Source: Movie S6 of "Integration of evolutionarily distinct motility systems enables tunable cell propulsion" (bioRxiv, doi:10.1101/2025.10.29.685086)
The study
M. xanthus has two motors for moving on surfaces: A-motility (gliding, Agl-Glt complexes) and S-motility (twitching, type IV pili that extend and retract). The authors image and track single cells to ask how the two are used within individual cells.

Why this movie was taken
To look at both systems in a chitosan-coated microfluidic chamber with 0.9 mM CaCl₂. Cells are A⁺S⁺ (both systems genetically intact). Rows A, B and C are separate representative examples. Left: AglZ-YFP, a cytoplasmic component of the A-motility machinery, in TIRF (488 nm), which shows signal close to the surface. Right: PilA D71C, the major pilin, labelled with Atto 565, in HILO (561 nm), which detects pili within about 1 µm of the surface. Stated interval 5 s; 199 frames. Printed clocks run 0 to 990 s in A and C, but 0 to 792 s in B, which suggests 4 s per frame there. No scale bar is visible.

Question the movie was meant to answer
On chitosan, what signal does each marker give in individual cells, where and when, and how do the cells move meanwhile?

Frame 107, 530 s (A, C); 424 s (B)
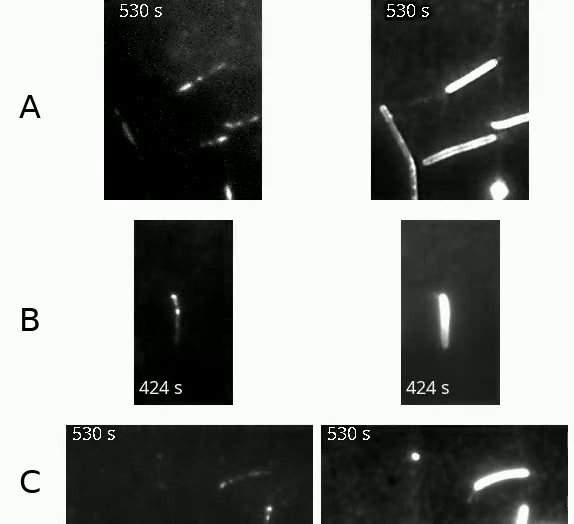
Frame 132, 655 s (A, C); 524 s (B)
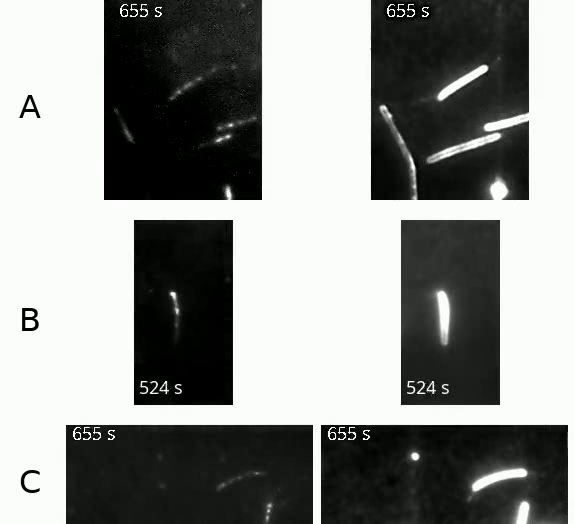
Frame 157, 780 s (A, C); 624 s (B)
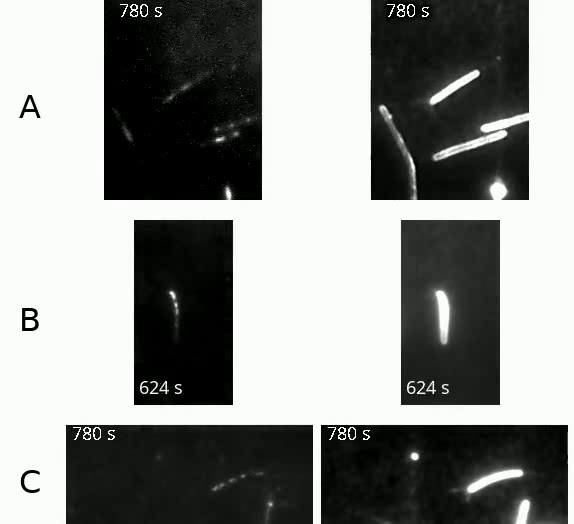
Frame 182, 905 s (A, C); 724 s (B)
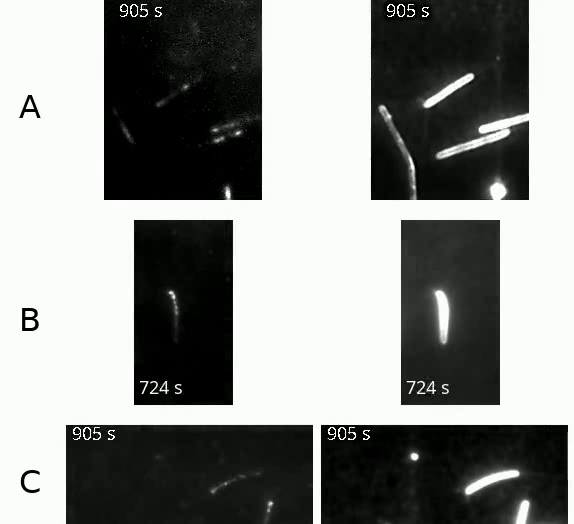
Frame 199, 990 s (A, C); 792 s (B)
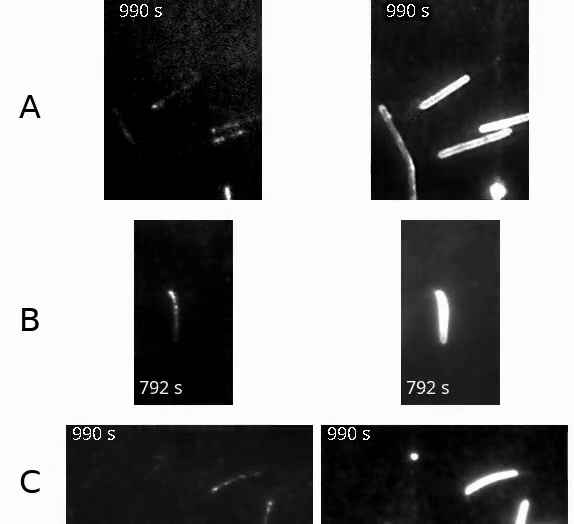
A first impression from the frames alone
A long PilA filament shortens very slowly from the cell side, with its far end fixed, during the cell's fastest movement. Seen: after AglZ moves to the new pole, a faint PilA filament longer than half a cell stands ahead of it from about 515 s. The cell advances along it, the far end stays roughly in place, and the filament is hard to see by about 780 s. Pace rises from roughly 4-5% to 7-9% of a cell length per minute, then falls to about 5% once the filament is gone. Known: free type IV pilus retraction is far faster than this. Inference: either the pilus retracts almost stalled, limited by adhesive or gliding complexes in the same cell, or Agl-Glt gliding carries the cell over a passive filament. In the first case the two motors would be mechanically coupled in one cell, with gliding adhesions setting the pilus retraction speed. The cause of the speed change is not shown.

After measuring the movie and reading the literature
Pili show just after two cells speed up
In two cells of one movie, forward movement roughly doubled a few frames before a long pilus with a nearly stationary far end became visible ahead of the cell, so the pilus may be a companion of the speed-up and is not shown to cause it.

First, what cannot be tested here: whether the pilus pulls. That needs pilT and gliding-null cells with labelled pili on chitosan, and faster imaging; none is among the movies. The one test of order that could be run came out against a pulling pilus as the trigger.

Myxococcus cells glide on fixed adhesions marked by AglZ and also haul themselves with type IV pili. The first reader saw a pilus shorten slowly during a cell's fastest movement. The basic sight is real. In row A the upper cell moves at 4.8% of its length per minute, 8.4% between frames 100 and 156, then 5.3%. A filament ahead of it goes from 0.71 to 0.42 cell lengths between frames 110 and 150, its far end nearly still as the pole advances. At the stated pixel size (display scale inferred) the fast phase is about 0.6 um/min, some fifty times below the retraction speed in the paper's model.

Several measurements count against the pilus setting the speed. Its near part was faintly present from about frame 85 without the speed-up; the far part appeared at 102-109, after the break at 97-103. Slowing began with 0.4 of a cell length of filament left. The filament lies about 15 degrees off the direction of travel and does not swing with the pole, although compression weakens that test. A stationary dot at the rear pole is uncovered at frame 104, so rear release may contribute.

Row C repeats the sequence: 0.082, then 0.192, then 0.059 px/frame, with the break at frame 134 (130-136) and the filament only from 138-139. New AglZ foci appear around that speed-up. An earlier filament in row C, frames 42-55, came and went with little change in movement. So a marked fast phase accompanies 2 of 3 filament episodes, in two cells chosen because filaments were visible, and follows-on order holds in 2 of 2.

I therefore favour gliding, or settling of the pole nearer the surface, as the source of the speed change, with the pilus a companion (55%). Slow loaded pulling remains possible (30%): in A no new AglZ focus marks the rise, and in C the filament goes on shortening or fading after the pole almost stops. Motor coupling through adhesions is a further inference that nothing here tests.

The paper claims co-propulsion from populations and says single retraction events could not be linked to movement. Pilus-driven movement with this label is known. This is a small, suggestive timing record, not a new mechanism.

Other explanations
1) A bound pilus pulls, shortening slowly because it is loaded, about 30%. FOR: fast phases of 1.75-fold (A) and about 2.3-fold (C) overlap a far-end-fixed filament; the proximal filament of A was already faintly there from frame 85, so pull before full visibility is possible; in C the filament continues to shorten or fade from 22 to 11 px after frame 165 while the pole barely moves. AGAINST: order of events in 2 of 2 cells; episode 3 without a fast phase; off-axis geometry; no turning of the cell (31.2 to 32.8 degrees).
2) Release of the rear pole in A, about 10%. FOR: stationary dot uncovered at frame 104; length at threshold 170 falls from 60.2 px to about 58-59. AGAINST: dot merges with the mask; uncovered slightly after the break; does not explain the drop at 156.
3) Apparent shortening is only fading, halo or compression, about 5% for A frames 104-150, since the cell edge itself advances; more likely for late frames and for the late decay in C.

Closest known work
Nearest opened: PMC7668184: PilA D71C filaments at the leading pole of M. xanthus seen extending and retracting and propelling cells on carboxymethylcellulose. Same organism and label; it has no simultaneous AglZ record in the passages read. What is left as new is only the timing of individual far-end-fixed filaments against cell speed and AglZ foci, in 2 cells. PMC13584747 (opened): PilU proposed to act with PilT in retraction under high load; tracks cells, not single filaments beside gliding foci. Seen only as search openings, not opened: PMC4014417 (gliding motors elastically coupled to substrate), PMC4731782 (pilus-driven single cells in methylcellulose), PMC11178785 (retracting adhesion pili in Sulfolobus).

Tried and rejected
My own earlier preference for slow pulling as the leading explanation (45%) was lowered after the row C onset test and the third episode. Stage drift: rear dot stays put in the kymograph; a left neighbour shifts at most about 1.65 px. Field-wide speed change: the right-hand cell of row A slows over the same period. New AglZ foci as trigger in A: none timed to frame 100. A filament left behind on the flank: ambiguous, since the flank spot drifts with the pole after about frame 183. Movie S7 as a repeat: too coarse. The A far-end detector after frame 165 lies in the halo and is not used.

